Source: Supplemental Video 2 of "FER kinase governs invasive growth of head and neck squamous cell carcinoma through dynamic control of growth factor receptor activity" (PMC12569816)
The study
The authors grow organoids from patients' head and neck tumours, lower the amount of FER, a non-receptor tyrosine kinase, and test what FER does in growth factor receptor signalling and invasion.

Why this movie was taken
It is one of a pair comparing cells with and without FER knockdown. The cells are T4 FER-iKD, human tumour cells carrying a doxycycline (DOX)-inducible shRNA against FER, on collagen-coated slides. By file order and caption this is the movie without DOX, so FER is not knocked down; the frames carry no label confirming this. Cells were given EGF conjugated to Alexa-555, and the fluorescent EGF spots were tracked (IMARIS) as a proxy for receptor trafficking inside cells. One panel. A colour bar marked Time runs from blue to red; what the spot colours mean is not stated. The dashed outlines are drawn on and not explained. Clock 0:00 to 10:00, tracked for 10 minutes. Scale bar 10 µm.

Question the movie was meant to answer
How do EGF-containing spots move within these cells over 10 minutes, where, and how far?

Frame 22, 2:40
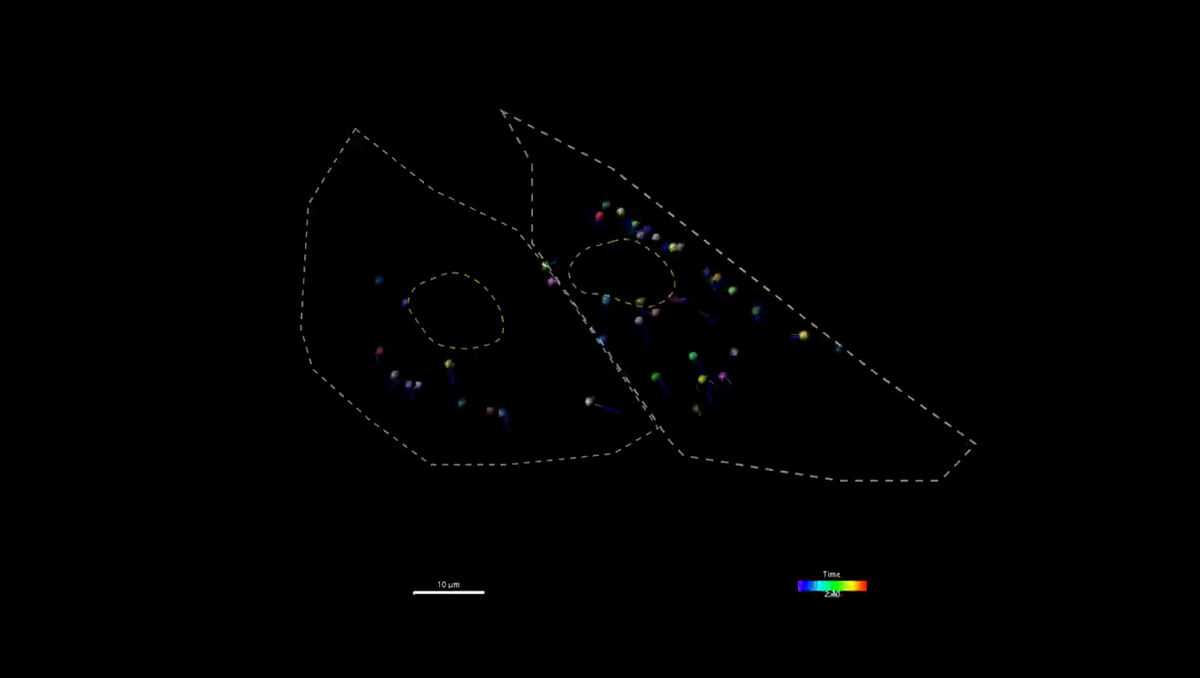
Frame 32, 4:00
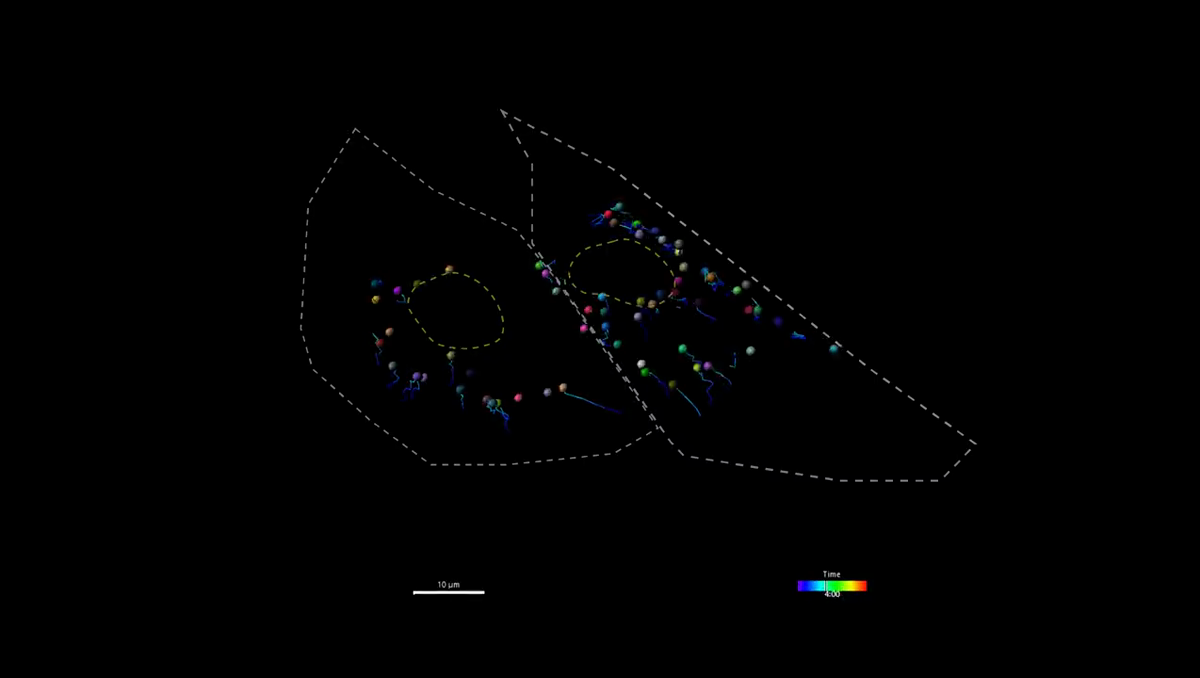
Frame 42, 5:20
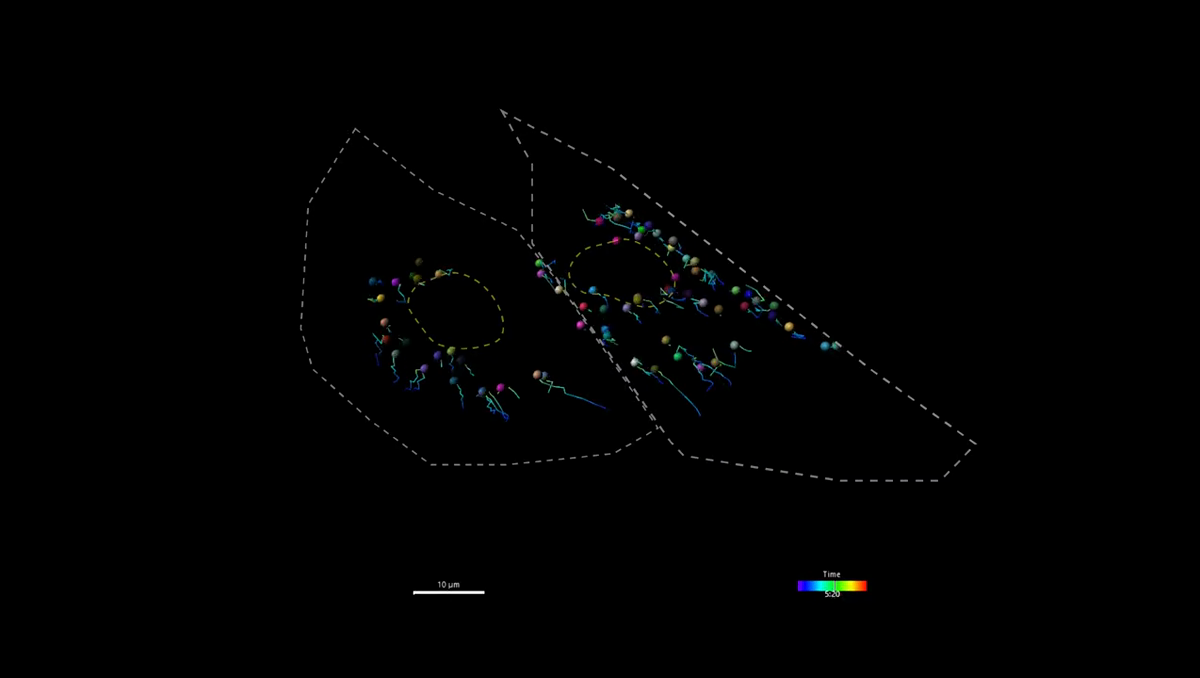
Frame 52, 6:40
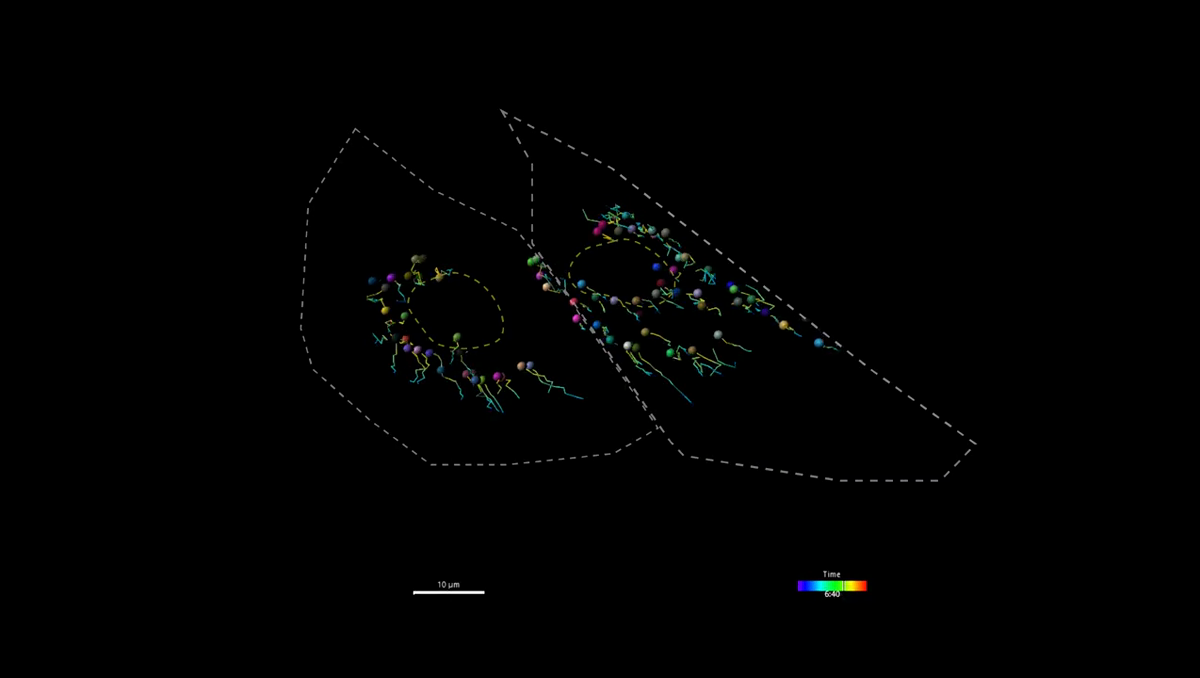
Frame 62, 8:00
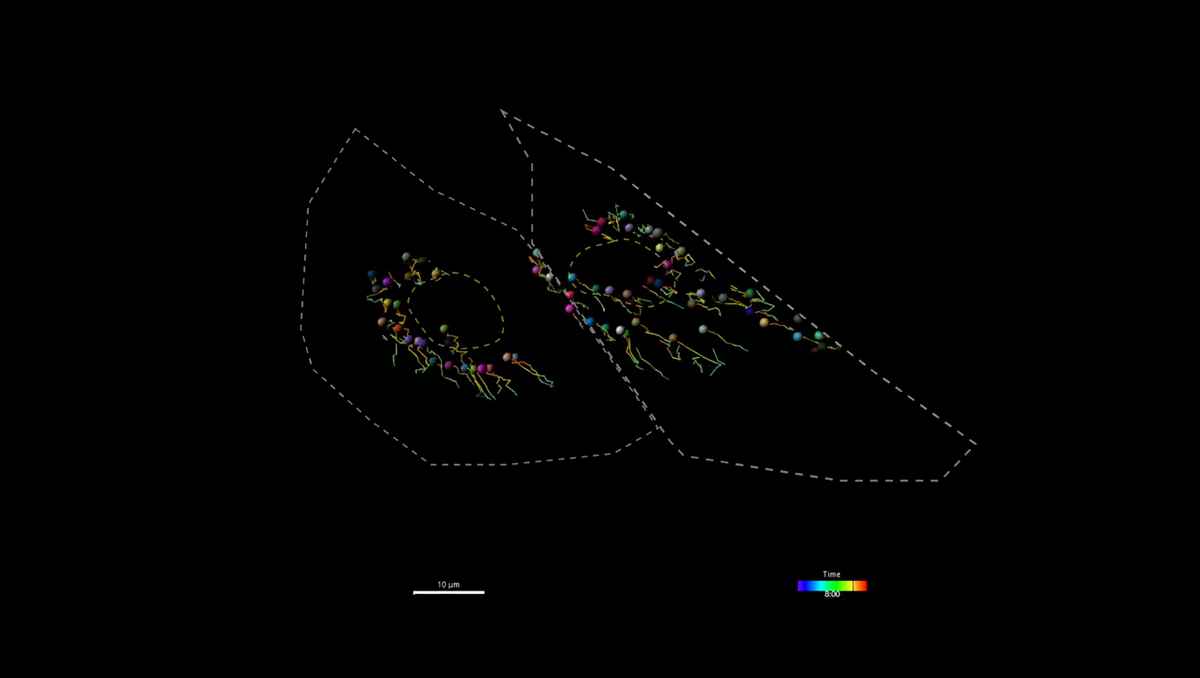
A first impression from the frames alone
Most 'inward trafficking' may be EGF carried by moving cytoplasm or cortex (retrograde flow or rear retraction), not individual motor runs. Frames: in both cells, neighbouring spots travel on nearly parallel tracks with one general heading, whichever side of a nucleus they lie on. Displacement is graded: spots toward the lower margins and outer edge move several micrometres or more, while those on the far flanks of both nuclei barely move. Sustained speeds are only about 0.02-0.08 µm/s over minutes. Established knowledge: dynein runs are usually much faster and interrupted, whereas retrograde actin flow, contraction or rear retraction is slow, sustained and shared by neighbours. Ligand-bound EGFR can also ride actin flow while still at the surface. Inference: much of the tracked distance may be a contraction field anchored on the far side of the nuclei. If so, a FER effect on track length could reflect adhesion, actin or contractility rather than endosome sorting.

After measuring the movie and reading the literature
Two cells share a motion lengthening EGF tracks
In both control cells of the one control movie, much of the apparent travel of growth-factor spots fits one slow motion shared by the two neighbours, perhaps a sample shift or both cells moving, added to a weaker movement towards each nucleus.

What cannot be settled comes first. The movie shows rendered tracks under drawn, static outlines. Without raw nuclei, edges or a fixed mark, sample drift cannot be separated from cells that really move. The label 'artefact' is my most probable reading (0.45), not a demonstrated one.

EGF taken up by a cell normally travels inward on microtubules. The first reader suspected that the surroundings move and carry the spots. I re-tracked both movies of the paper (31 time points, 20 s apart).

Seen: in 2 of 2 no-DOX cells, neighbouring tracks run parallel (polar order 0.76, 0.70) and movement is graded: about 1.0 um/min below and right of the nucleus, 0.5 beside it, 0.0-0.3 beyond it. The right cell's far side has no common heading, and net speed, about 0.015 um/s, is slower than the reader said. In 2 of 2 +DOX cells the pattern is weak or absent.

The reader's contraction fits, but another account does too. Fitting each no-DOX cell alone with uniform drift plus movement to its own nucleus gave matching drifts, (-0.51,-0.49) and (-0.50,-0.39) um/min, with a difference indistinguishable from zero. Cells contracting independently need not agree; a shifting field, or two cells moving together, would. Pure drift is excluded because far-side spots stay put.

Several results cut the other way. Contraction fits the right cell better than drift plus inward movement, and the left cell worse. Step-by-step motion of the two cells correlates weakly, 0.38 and 0.09. The same tracks sped up in the right cell but not in the left. The left cell's outermost spot barely moved. Only 1 of 61 right-cell tracks leaves its outline.

Some of the authors' effect remains. Spots still approach the nucleus at 0.53 and 0.36 um/min without DOX, against 0.03 with DOX, although the right cell's early value is not distinct from zero. Subtracting fitted drift reduces the displacement gap from 2.0 to 0.8 um; it persists at p=0.009, counting tracks from two cells per movie. This concerns these two movies, not the paper's three replicates. Fig. 4D nevertheless prints a one-sided no-DOX stretch, and I found no motion correction in the methods passages read.

Inferred and untested: drift, contraction or joint migration as cause; any role of FER in it. Dynein is not excluded: EGF endosomes can move as dynein-driven cohorts, and 20 s sampling may hide runs, though run-like skew was absent. Bulk cell motion at this rate is known. What is left as new is narrow: one field where a shared motion lengthens EGF tracks. The check is simple: do the raw nuclei shift up-left by about 6 um?

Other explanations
1. Contraction, rear retraction or retrograde flow anchored beyond each nucleus (the reader's idea), including both cells moving together, 0.35. For: negative divergence in 2 of 2 no-DOX cells (L -0.138, CI -0.195 to -0.098; R -0.062, CI -0.090 to -0.033 /min) and in 0 of 2 +DOX cells; receding edge; better fit in R; rate like bulk mass motion in RPE cells. Against: gives no reason why two cells share a fitted drift; no pulsatile neighbour correlation (0.01 in R; in L 0.11 under 3 um, otherwise zero or negative). Drift plus inward transport nearly equals contraction to an offset sink, so fits alone cannot decide. Actin, myosin and adhesion are unimaged: untested.
2. Dynein-driven cohort transport alone, 0.20. For: known for EGF endosomes; inward term without DOX. Against: nucleus-directed motion alone R2 0.25; steps lack the positive skew of simulated 0.5-1.4 um runs (observed -0.40, -0.76; simulated 1.5-3.5). Rejection of fast jumps by the tracker, or 20 s sampling, could hide runs; slow mean speed alone does not exclude dynein. Dynein inhibition: untested.
3. Pure rigid drift: excluded in this movie; translation alone R2 0.43-0.49, far-side spots stay put.
4. My linking errors: unlikely; movie-wide velocity and order stable over gates. Fitted drift itself was not repeated over gates.

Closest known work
Nearest, PMC7889693 (opened): EGF-APPL1 endosomes move as a dynein-dependent cohort to the perinuclear region within 10 min in HeLa. Same cargo and window; I saw no subtraction of shared field motion in passages read. Left as new: only that in this one no-DOX field a motion shared by two cells explains much of the travel.
PMC9005622 (opened): nucleus and cytoplasm move with the cell, up to about 1 um/min; same rate and the same reason to subtract cell motion.
PMC2518865 (opened): HPV particles, and by its citation EGF receptor, ride actin retrograde flow; 2.2 um/min, surface cargo on protrusions.
PMC3167862 (opened): dynein drives 85-98% of long inward early-endosome moves in fast bursts at 28 frames/s.
PMC3447934 (opened): directed EGF-QD motion in A549 needs microtubules.
PMC7797899 (opened): FER-PKCdelta sets EGFR recycling versus degradation; no motion analysis in passages read.

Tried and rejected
Rigid translation alone; nucleus-directed motion alone. Convergence on a free sink at constant speed: R2 0.58 (L), 0.42 (R), with R's sink about 45 um away, so no believable microtubule centre. Pulsatile flow by time-locked neighbour steps: not found, while the same raw measure found the mean coherence (0.23 in R). Stage jitter shared between cells: weak (0.38 x, 0.09 y), so any drift must be smooth. Run-like skew: none. Border crossing as proof of drift: dropped, only 1 of 61 tracks crosses.

